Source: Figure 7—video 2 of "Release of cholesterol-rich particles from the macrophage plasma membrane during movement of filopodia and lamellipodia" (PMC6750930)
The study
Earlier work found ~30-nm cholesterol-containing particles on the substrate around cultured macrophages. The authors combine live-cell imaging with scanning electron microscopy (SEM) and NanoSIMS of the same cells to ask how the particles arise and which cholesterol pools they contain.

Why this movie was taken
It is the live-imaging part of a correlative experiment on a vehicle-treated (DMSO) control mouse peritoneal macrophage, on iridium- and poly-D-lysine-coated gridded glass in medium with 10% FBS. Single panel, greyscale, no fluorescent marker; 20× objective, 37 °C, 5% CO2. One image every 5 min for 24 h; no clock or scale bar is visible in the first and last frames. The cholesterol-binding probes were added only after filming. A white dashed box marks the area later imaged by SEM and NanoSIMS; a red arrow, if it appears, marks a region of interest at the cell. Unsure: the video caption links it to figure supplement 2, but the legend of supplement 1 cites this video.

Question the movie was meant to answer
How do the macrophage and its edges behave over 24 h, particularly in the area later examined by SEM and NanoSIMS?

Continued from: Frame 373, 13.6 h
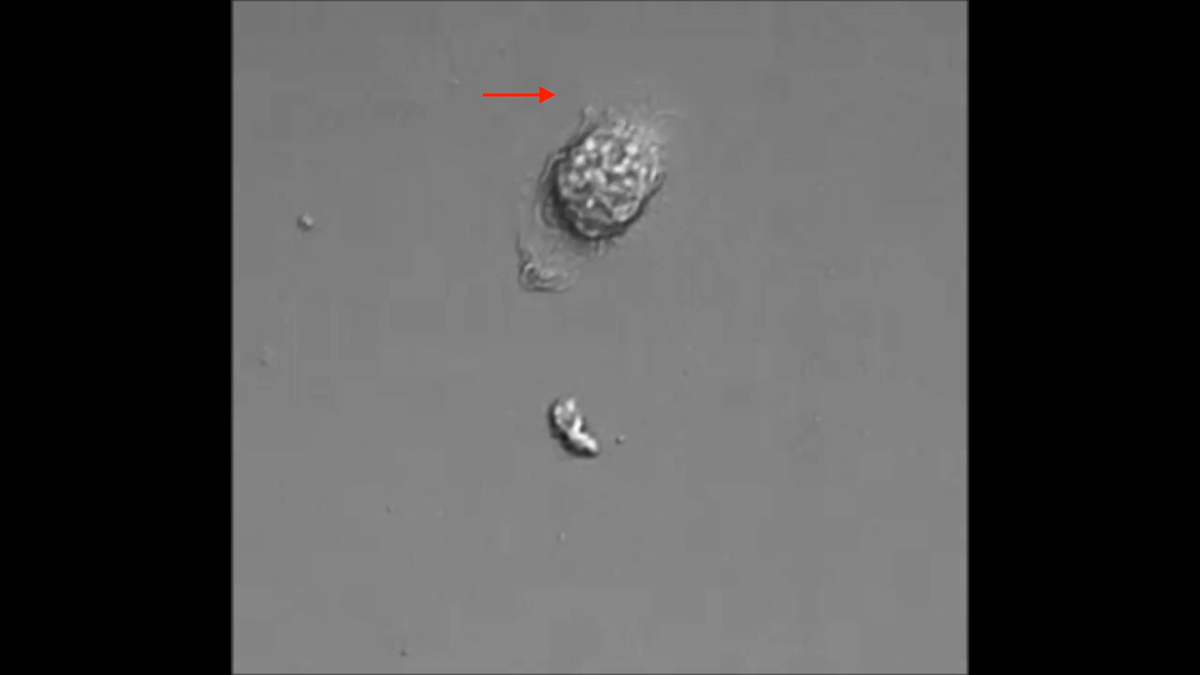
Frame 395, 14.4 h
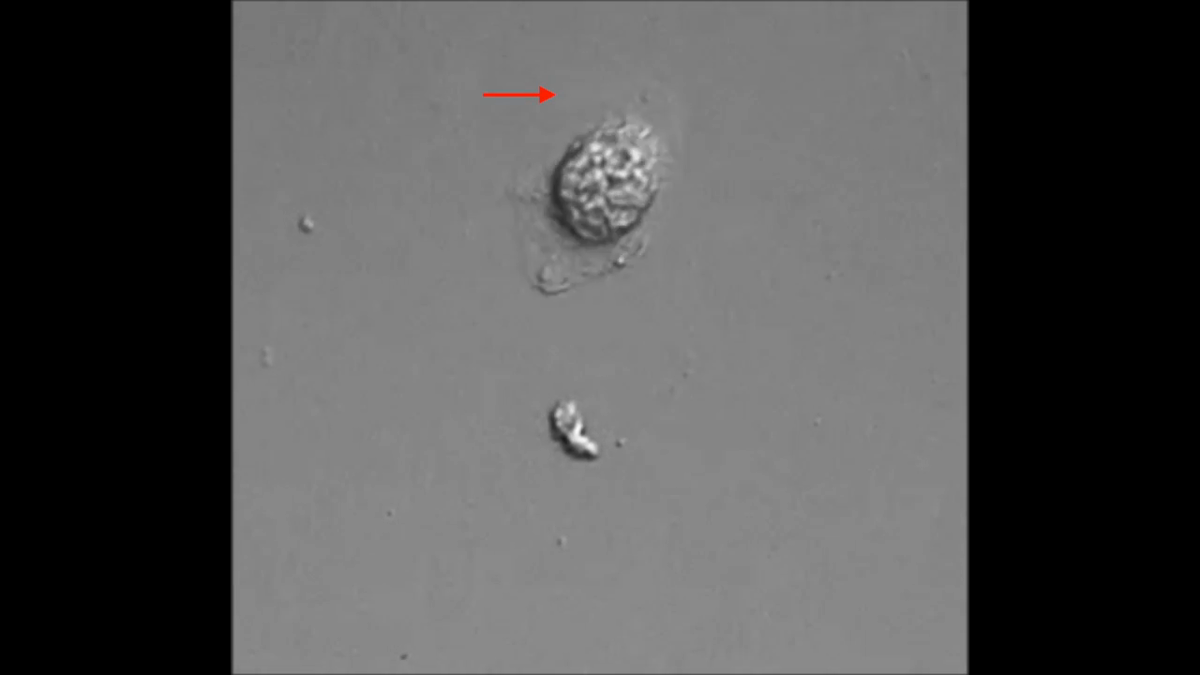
The macrophage runs a full ruffling cycle around the lamella facing the refractile body in under an hour, over an unchanged footprint. A sharp rim rises along one flank from the outer corner by 13.7 h. By 13.8 h raised membrane spans the whole free edge and a broad fold stands at the corner beside the body, as if actin assembly spread along the margin, probably as a lateral wave of Rac and Arp2/3 activity. The rim collapses about as fast as it rose: it is already low and broken by 13.9–14.0 h.

At 14.1 h a faint outline still follows the former border, good evidence that this lamella mostly flattens and stays spread rather than detaching. Ruffling restarts at the body-side corner at 14.2 h, and by 14.4 h a small loop marks the outer corner again, supporting durable or re-forming adhesions there.

The opposite lamella folds briefly, then lies low by 14.4 h. The body stays anchored, and no edge resolvably crosses the arrowed substrate.

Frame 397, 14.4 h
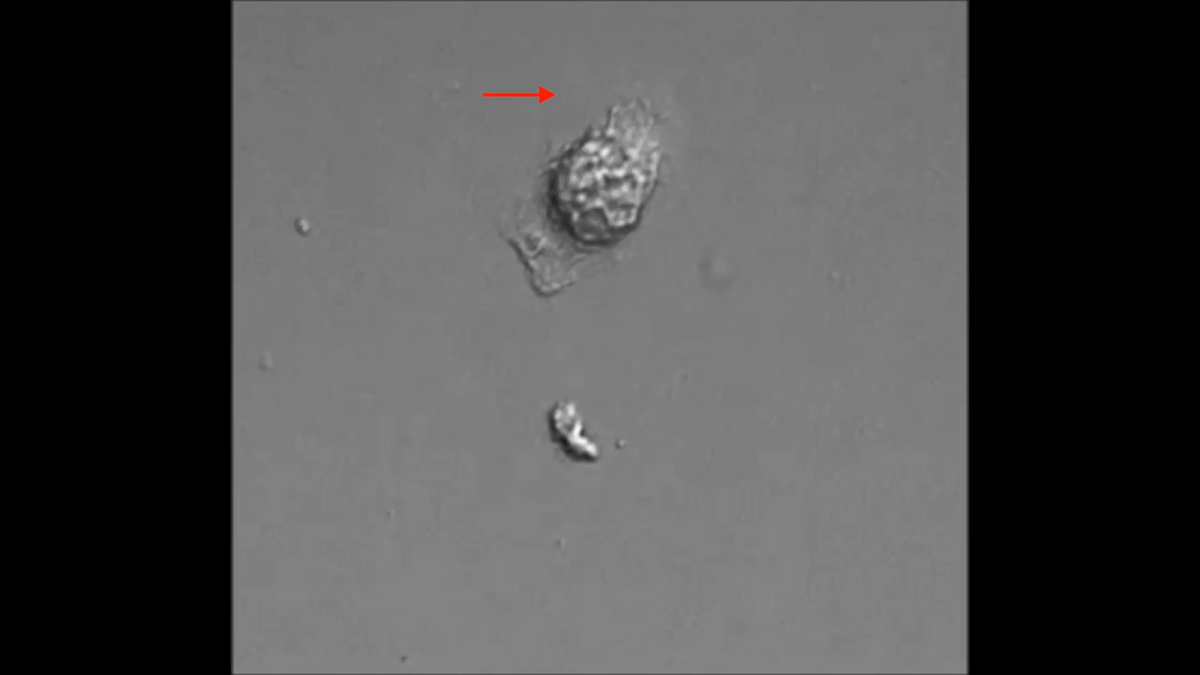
The macrophage shifts its ruffling around the periphery within about 5 minutes. The lamella facing the refractile body loses the folds at its body-side corner, while a sharp rim rises from the outer corner along the adjoining flank, with a V-shaped fold set inside it. The outer corner itself holds its place, again fitting a durable or re-forming adhesion there, with actin assembly probably switching from one side of it to the other.

At the same time the opposite lamella, low in the previous frame, stands up as a granular, folded sheet beyond the body. Both ends can therefore ruffle together, so neither is a stable leading edge. Because this membrane appears so quickly, it could be new protrusion or an already spread, faint sheet folding up. The body narrows slightly, perhaps from contraction or membrane moving into that sheet, but stays anchored. The sheet's raised margin comes nearer the arrow, yet no edge resolvably crosses the marked substrate.

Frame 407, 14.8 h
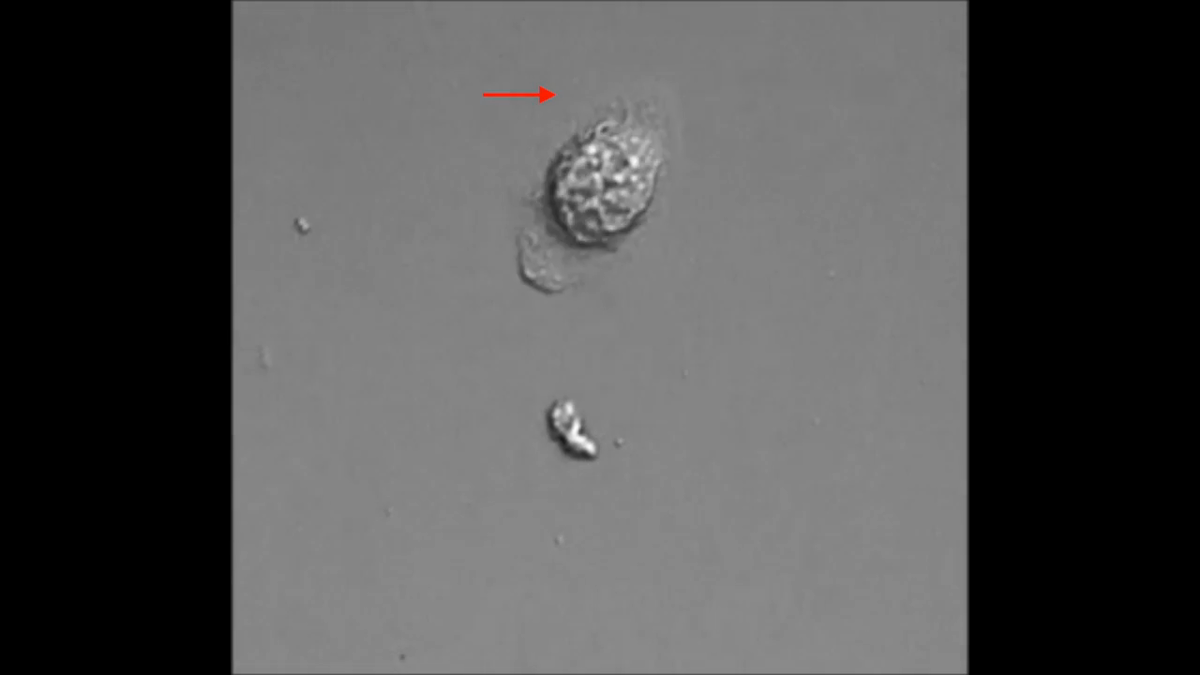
The macrophage flattens one set of ruffles and raises another within about 20 minutes, while its body stays anchored. By 14.6 h the rim and V-shaped fold on the lamella facing the refractile body have sunk to a small tuft at the outer corner, and low folds fringe the base of the body. At 14.7 h the tuft builds into a looped fold, and a faint arc runs from it along the flank, tracing thin membrane that had little contrast before. This supports a sheet that largely stays spread between ruffles, though rapid re-extension remains possible. By 14.8 h the corner carries a single smooth-rimmed lobe, probably a renewed actin burst at the same adhesive site, while the folds on the other flank have subsided.

The opposite lamella loses its tall folds and lies as a faint, granular apron, with a small curled fold beside the body. Its collapse probably reflects ruffle disassembly rather than withdrawal. No edge resolvably crosses the arrowed substrate.

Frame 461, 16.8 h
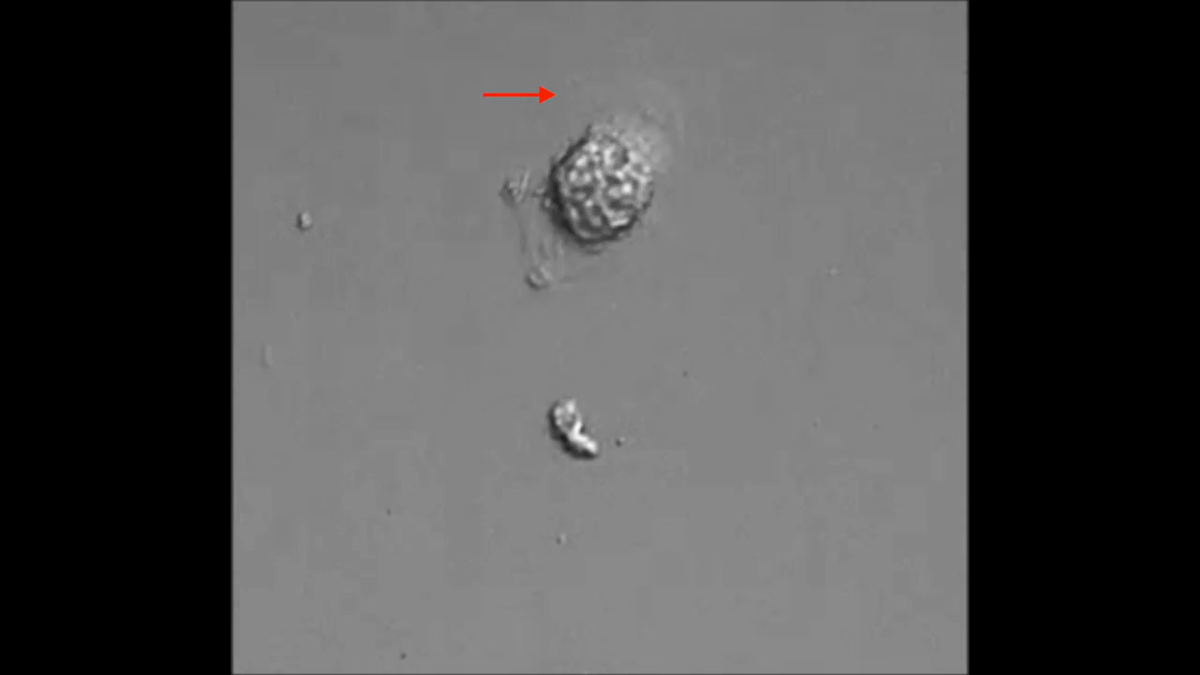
The macrophage holds its thin sheet between recurring anchor sites while ruffles rise and collapse across it. At 15.1 h a ruffled tuft stands out on the flank, joined by a faint edge to the outer corner of the lamella facing the refractile body. The tuft is gone at 15.3 h and back, with its edge, by 15.5 h. The sheet is low at 15.8 h, carries a sharp rim around the outer corner at 15.9–16.0 h, then only fine ridges at 16.1 h. Folds return along the flank at 16.4 h, and by 16.8 h the tuft is again in nearly the same place, with a taut, slightly inward-bowed edge running to a compact fold at the outer corner. Such an edge suggests membrane or actomyosin tension between two adhesive points, so the flank corner continues to behave like a durable or re-forming adhesion.

The body ends rounder, probably by mild contraction. A faint curved outline still lies beyond its opposite end, about where it lay in the first hours, so that lamella probably remains spread; no edge resolvably crosses the arrowed substrate.

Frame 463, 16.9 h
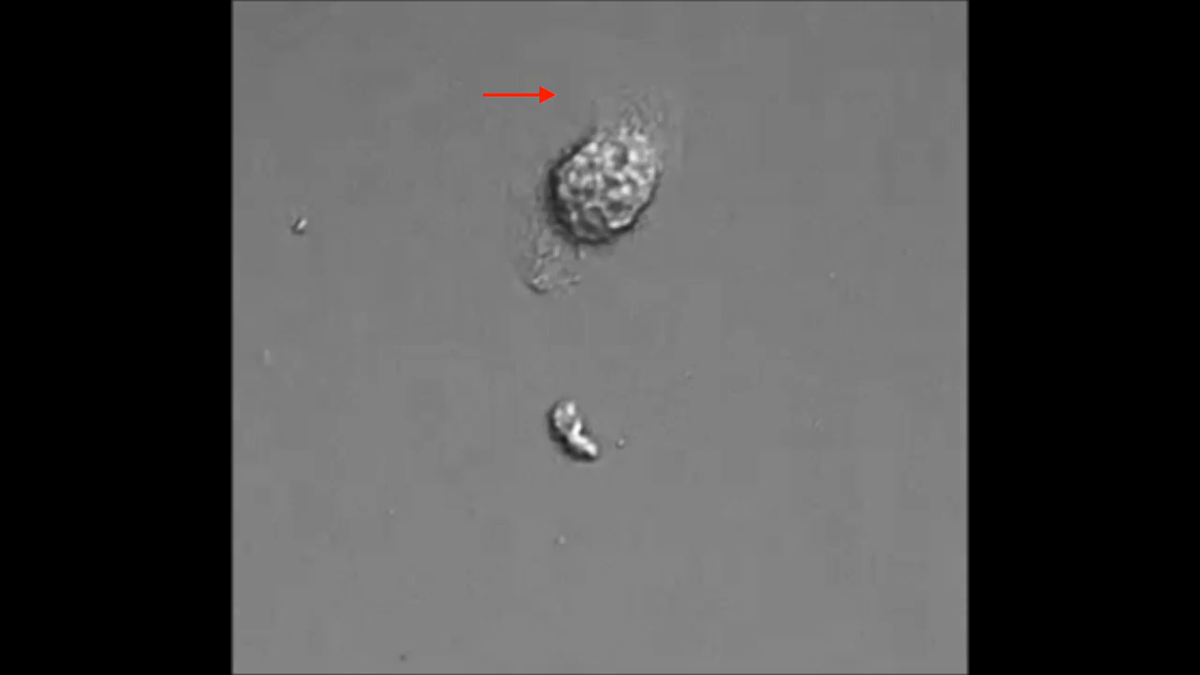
The macrophage collapses the ruffle on its flank within about 5 minutes while keeping hold of the outer corner of the lamella facing the refractile body. The raised tuft and the taut edge that joined it to that corner are gone, leaving low, granular ridges and a small arc at the corner, close to its former place. Faint streaks persist about where the tuft stood, so the sheet there probably flattened as its actin disassembled, with tension along the edge relaxing, though partial detachment cannot be excluded. The flank site may still be adhesive, but it is a less certain anchor than the outer corner.

Granular folds now rise on the opposite lamella, and the body lengthens slightly toward them, reversing its recent rounding. Renewed actin assembly with local relaxation of contraction would fit. The folds bring visible membrane nearer the arrow, but no edge resolvably crosses the marked substrate.

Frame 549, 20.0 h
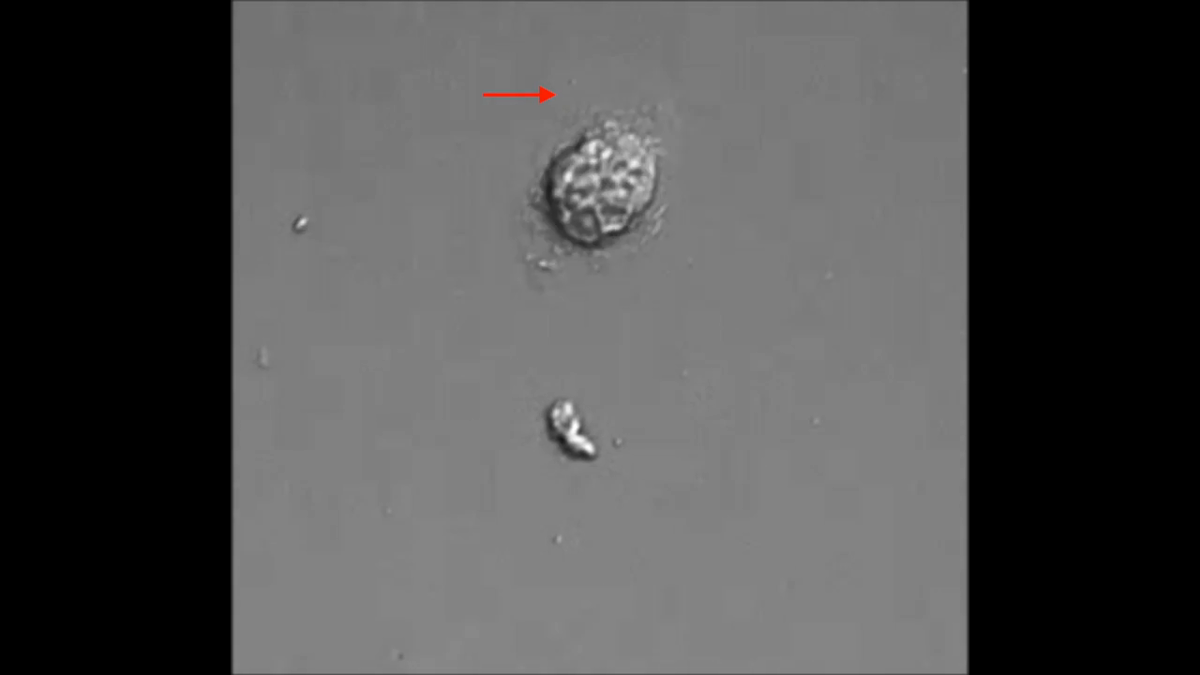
The macrophage completes further rounds of ruffling over the same footprint, and the flank site again acts as a recurring anchor. At 17.7–17.9 h membrane stands there again, with an edge leading toward the outer corner of the lamella facing the refractile body, so adhesion there probably persists or re-forms. The sheet fades by 18.4 h, leaving a small tuft at the corner, and a taut flank edge is back by 18.5 h. By 19.5 h a nearly continuous rim runs from the flank around the corner and back toward the body, probably from actin assembly spreading along the margin. By 20.0 h that rim has broken into short folds closer in, with only a faint trace near the corner, so flattening and partial withdrawal both remain possible. Separate images now come only half as often, so brief ruffles can be missed.

The body tapers toward the opposite lamella at 18.9–19.5 h, then rounds up, probably by contraction, as that lamella's visible texture shortens to a granular apron. Its faint outer border is also weaker than before, although its reach has changed little. Ridges also rise on the far flank. No edge resolvably crosses the arrowed substrate.

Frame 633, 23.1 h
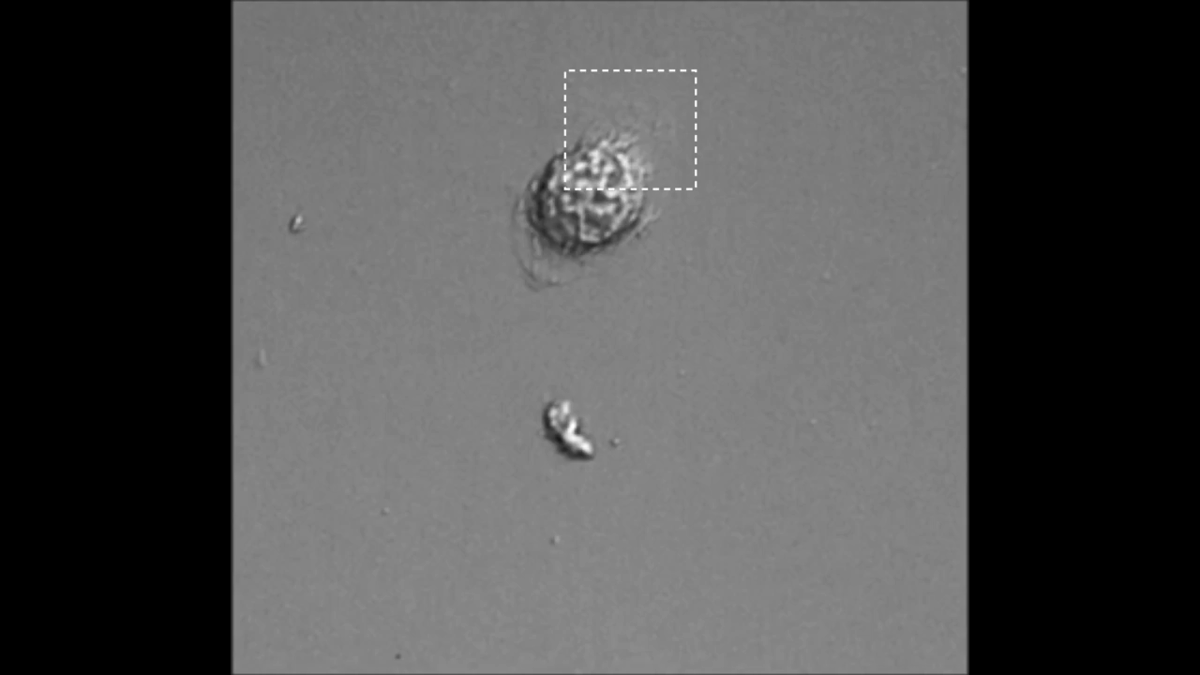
The macrophage withdraws visible membrane from the opposite lamella while it keeps rebuilding the lamella facing the refractile body. Until about 17 h the opposite sheet's reach was nearly constant; over these three hours its visible edge draws in by roughly a fifth of a body width, and by 22.5–23.1 h only short ridges lie close to the body, with faint texture beyond. The faint outer border that persisted through earlier ruffling cycles weakens and can no longer be found. The other lamella keeps its contrast and extent, so general fading of the image does not explain this; real withdrawal is more likely than flattening, although a film too thin to see could remain.

From about 22.2 h the thick body also shifts slightly away from this end, probably by actomyosin contraction once adhesions there weaken. Meanwhile the outer corner of the lamella facing the refractile body carries a tuft at 20.5 h, a looped fold at 22.0 h and, by 23.1 h, a broad, smooth rim, so adhesions there probably persist or re-form.

The box for SEM and NanoSIMS covers the withdrawing end and the substrate beyond it, ground that membrane covered and repeatedly folded over for most of the day. Any ~30-nm particles left there would be invisible here.

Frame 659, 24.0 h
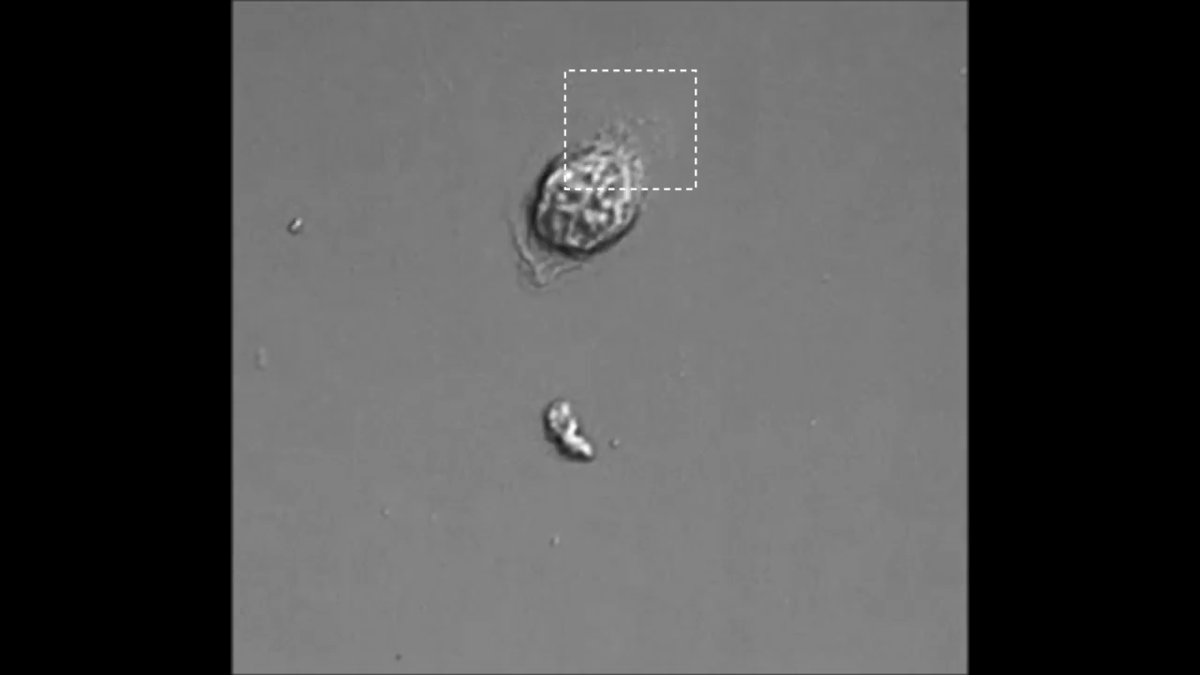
The macrophage ends the movie still ruffling on one side but drawn back on the other. On the lamella facing the refractile body, a rounded rim at 23.2 h fades, then a sharp, straight ridge runs from the outer corner toward the body by 23.8–23.9 h. By 24.0 h it has become a V-shaped fold with its point still at that corner, probably as actin assembly shifts to the corner's other side. This again fits durable or re-forming adhesion there. Ruffles on the far flank are gone by 23.4 h, leaving a smooth margin.

Inside the boxed area, visible membrane is at its shortest at 23.3–23.4 h. Granular folds then rise on the opposite lamella at 23.6–23.7 h, and patchy, speckled membrane remains at 24.0 h, so the edge is still active. It does not regain its old ground: its reach stays about a quarter of a body width short of where it held for most of the day. The withdrawal has therefore lasted to the end of filming, leaving formerly covered substrate within the box exposed, as far as can be seen. The specks could be small folds or membrane remnants; the ~30-nm particles are unresolvable, so what was left behind must come from the SEM.

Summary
This macrophage spends the movie remodelling thin membrane around a nearly stationary body. Ruffles rise, fold and flatten so fast that few outlast one or two images, probably through bursts of Rac- and Arp2/3-driven actin assembly alternating with disassembly and actomyosin contraction. The lamella facing the refractile body is rebuilt over the same ground throughout: a sharp rim at 0.0 h, paired lobes at 3.1 h, a rim along the whole free edge at 10.9 and 13.8 h, and a V-shaped fold at 24.0 h. Its outer corner and, less strongly, a flank corner keep returning in nearly the same places. The opposite lamella ruffles over a faint, stable outline until about 18 h, then draws in by about a quarter of a body width, and from about 22 h the body shifts roughly an eighth of its width away from it. A floating clump at 4.5 h passes without an evident response. Times follow the stated 24 h; the movie has 220 image slots, which at 5 min each would span only about 18 h, and after 18.3 h every second image is a repeat. The order of events is unaffected.

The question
The movie answers this largely for edge behaviour. A spread macrophage keeps active edges with little net movement under vehicle control conditions. The box covers the opposite lamella and the substrate beyond. There, membrane folded and faded repeatedly without its outer border moving clearly, so most fading before about 18 h was flattening on a spread sheet. It then withdrew: the border is lost and visible membrane is shorter at 22.5–24.0 h, while the other lamella keeps its reach. Folds at 23.6–23.7 h show the edge is still active but do not regain the lost ground. The boxed substrate was therefore covered, worked over and then partly vacated, a history that could leave membrane behind. A film too thin to see cannot be excluded. The ~30-nm particles are unresolvable, so their origin and cholesterol content need the SEM and NanoSIMS.

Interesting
1. The macrophage withdraws from one end while keeping the other. Weakening adhesion under the opposite lamella, with contraction toward the durable corners, is a plausible cause. I am fairly confident of the withdrawal, but not of its cause. Imaging tagged paxillin or talin by TIRF, followed by SEM of the vacated strip against substrate never covered, would test whether particle density follows withdrawal.

2. The outer and flank corners recur while the edge between them turns over, often as a taut, inward-bowed line (7.7, 16.8 h). Long-lived adhesions or retraction fibres could guide re-spreading. Recurrence is clear; its cause is a guess. Integrin blockade, or tracking whether tagged adhesions persist through each collapse, would test it.

3. The macrophage ruffles constantly yet never travels to the refractile body about two body widths away. Other work links frequent ruffling to poor lamellipodial adhesion and inefficient migration [PMC11507850], which would suit this cell; a missing directional cue, or poly-D-lysine holding it in place, would too. In the study's latrunculin A movie the macrophages are rounded, without comparable lamellae, which supports actin as the driver here. Tracking many cells on different coatings, or with a local C5a gradient, would separate the causes.

